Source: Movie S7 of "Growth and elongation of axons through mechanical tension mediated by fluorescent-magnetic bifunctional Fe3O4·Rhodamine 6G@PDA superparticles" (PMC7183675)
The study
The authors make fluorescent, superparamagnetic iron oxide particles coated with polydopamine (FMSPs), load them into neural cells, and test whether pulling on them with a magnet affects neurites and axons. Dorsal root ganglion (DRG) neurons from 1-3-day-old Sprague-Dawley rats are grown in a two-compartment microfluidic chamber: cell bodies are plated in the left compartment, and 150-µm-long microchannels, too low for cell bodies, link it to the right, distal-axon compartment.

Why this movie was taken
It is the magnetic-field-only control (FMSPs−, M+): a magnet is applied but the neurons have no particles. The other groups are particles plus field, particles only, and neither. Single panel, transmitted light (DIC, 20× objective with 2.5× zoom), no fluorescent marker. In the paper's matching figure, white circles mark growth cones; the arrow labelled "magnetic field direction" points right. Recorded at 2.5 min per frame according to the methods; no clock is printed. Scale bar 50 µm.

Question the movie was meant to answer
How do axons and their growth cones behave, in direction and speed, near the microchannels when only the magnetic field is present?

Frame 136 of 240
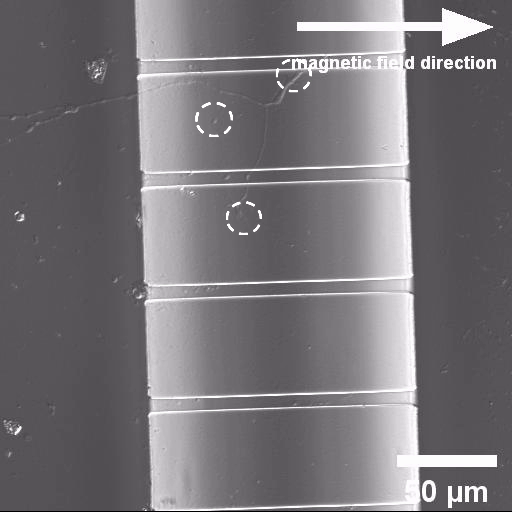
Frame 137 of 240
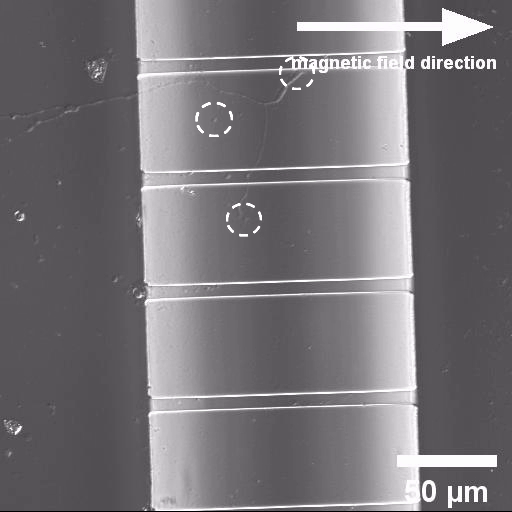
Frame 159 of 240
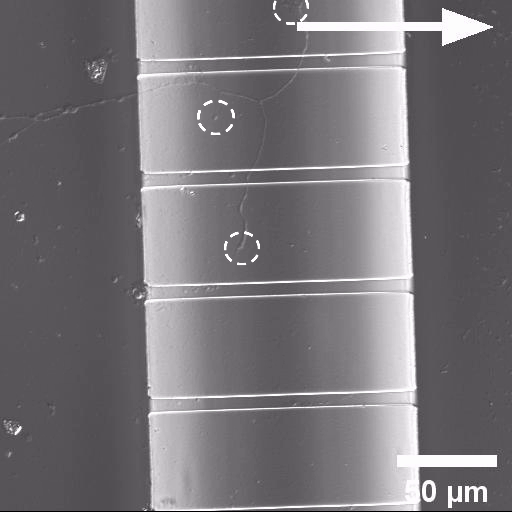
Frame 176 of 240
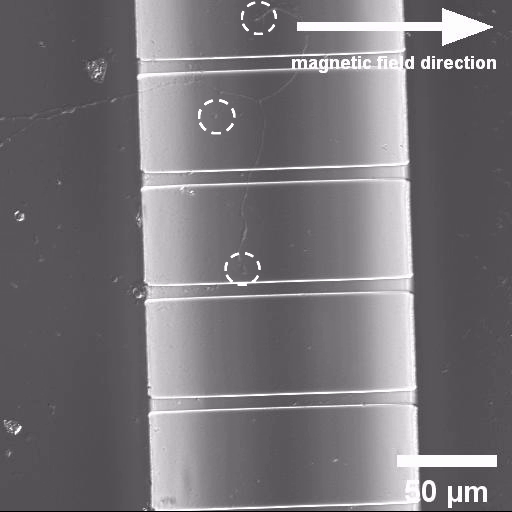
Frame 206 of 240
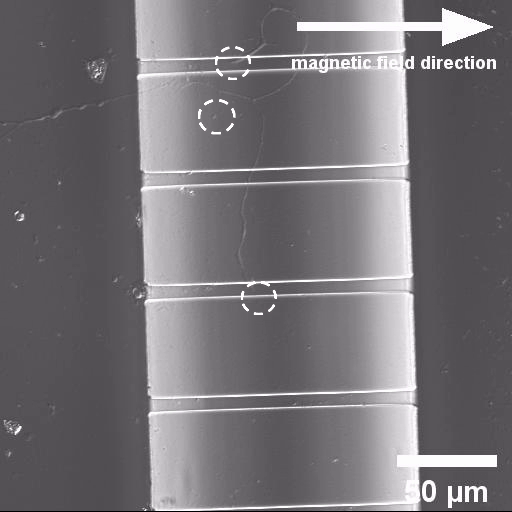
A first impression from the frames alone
The joined axon stem slides toward the cell bodies: the distal fork drifts back while the rear fork zippers the same way. Seen: the fork looked fixed within single intervals, but across the sheets it moves about 5-8 µm toward the cell-body side from frames 136 to 240, while block corners and debris stay within about 1 µm. The pioneer's segment beyond it keeps its bulge, so the pioneer now leaves the fork at a changed angle. The rear fork between the axons and the beads also move toward the cell bodies. Known: an adhesion fork moves until adhesion balances the tension in its branches. Inference: rear zippering and distal unzipping together would shift the whole adhered segment backward. This may reflect contractile shafts, or tension turning as the leading cone loops back. It runs against the field arrow and corrects my note that the fork simply holds its place.

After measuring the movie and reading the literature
Two stuck axons unzip ahead, zip behind
In one pair of nerve fibres stuck together, the point where they part crept back about 5 micrometres toward the cell bodies in under four hours while the fibres closed up behind, a movement that fits tension competing with stickiness, although neither force was measured.

The claim kept is narrow: in 1 of 1 joined axon pairs followed in this movie, the distal fork moved toward the cell bodies while the rear fork closed the same way. The mechanism is untested: no force was measured, nothing was cut, and no mark could be followed on the joined shafts under the block.

After registration, with debris steady to within about a pixel, the distal fork goes back 5.3 µm between frames 150 and 240, along the line of the stem. Both free paths shorten by 3-4 pixels, as taut fibres would. The opening angle goes from about 90° to 67°. Behind, the axons join over about 22 µm, at an angle of 20-44° in the usable fits. In a published zipper model a wide fork unzips and a narrow one zips, with measured equilibrium angles around 51°. That explains opposite behaviour at the two ends without sliding of the shaft, and I put it at about 65%.

Several results count against it or limit it. The fork stood almost still for 90 minutes at its widest angle, then moved in frames 186-222, so something else, such as pinning or a rise in tension after the second cone turned back, must be added. In the control without field or particles one fork also recedes, about 5-6 µm, but its angle stays at 55-67°. In the particles-plus-field movie one fork at a bright node stays put by eye. So 2 of 3 forks recede, and the angle change is seen in only 1 of the 2.

The first reader's stronger version, a backward shift of the whole segment, is partly supported. Beads outside the block do drift somaward as a coherent pattern, which favours it. But they move 2.4 times as far as the fork, started while the fork stood still, and the two motions correlate only weakly over seven steps. The receding fork in the control has no such drift. Earlier a bead moved the other way, and one spot moved like cargo. Contraction remains possible as a contributor. The magnet is not needed.

The source paper shows this fork in Fig. 7c but circles only the cone and plots elongation rate. Fig. 1, the supplement text and a search of the text add nothing on fork movement. The nearest known work, opened, is PMC5478281; what is left is one instance in sensory axons. Marking both shafts and cutting one branch would decide between unzipping and sliding.

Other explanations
1. Bulk sliding or shortening of the stem toward the soma: about 20% as main cause, 40% as contributor. For: bead pattern shifts coherently (r 0.72-0.90 between steps), always somaward, and its fast period (186-210) overlaps the fork's. Against: beads move 2.4 times as far as the fork; 9 px of bead shift happen in 150-186 while the fork moves 1 px; fork and bead steps correlate only weakly (7 steps, Pearson 0.48, P = 0.28, a check, too few to exclude coupling); bead spacing changes; S8's fork recedes without bead drift.
2. Beads are slow organelle or varicosity traffic unrelated to forks: about 50% for the beads. A fast spot at 205-226 and an opposite move in frames 50-80 show such traffic.
3. The second cone's turn back (frames 158-206) raises branch tension: about 40% as trigger. Fork motion speeds up after it (186-222). Timing in 1 event only; no force measured.
4. Magnetic pull: <3%. Against the arrow, no particles, and a no-field fork also recedes.
5. Drift or registration artefact: <3%.
6. True branch of one axon: <5%. The second cone is seen arriving and leaving. Whether each strand is a single axon is not resolved.

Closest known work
Nearest: PMC5478281 (eLife 2017, opened in passages). Axon shafts zip and unzip by tension against adhesion; mouse olfactory neurons; equilibrium angles, vertices moving parallel to the stem, segments with a vertex at each end, unzippering when tension rises. Same: geometry, direction rule. Different: DRG axons, hours, growing cones, opposite behaviour at the two ends with no manipulation. What is left as new is only this instance in DRG axons. PMC6275320 (opened in passages): review; axon shafts contract, but bulk material usually moves forward; no fork. PMC4624864 (seen in search only): traction in rat DRG growth cones.

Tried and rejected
Artefact by drift: rejected. A registration patch on isolated debris was unreliable and unused. Failed fits excluded: S7 138 and 144, S8 168; rear-fork fits with residual over 1.5 px (160, 206, 212, 220, 228, 234) not used. Kymographs under the block gave no moving marks; one static spot on the pioneer shows only that a stationary mark is detectable. Rigid translation of stem with fork: rejected as sole account. Falling angle as a general feature of receding forks: not repeated in S8. Laser cutting, blebbistatin and force measurement cannot be run here.

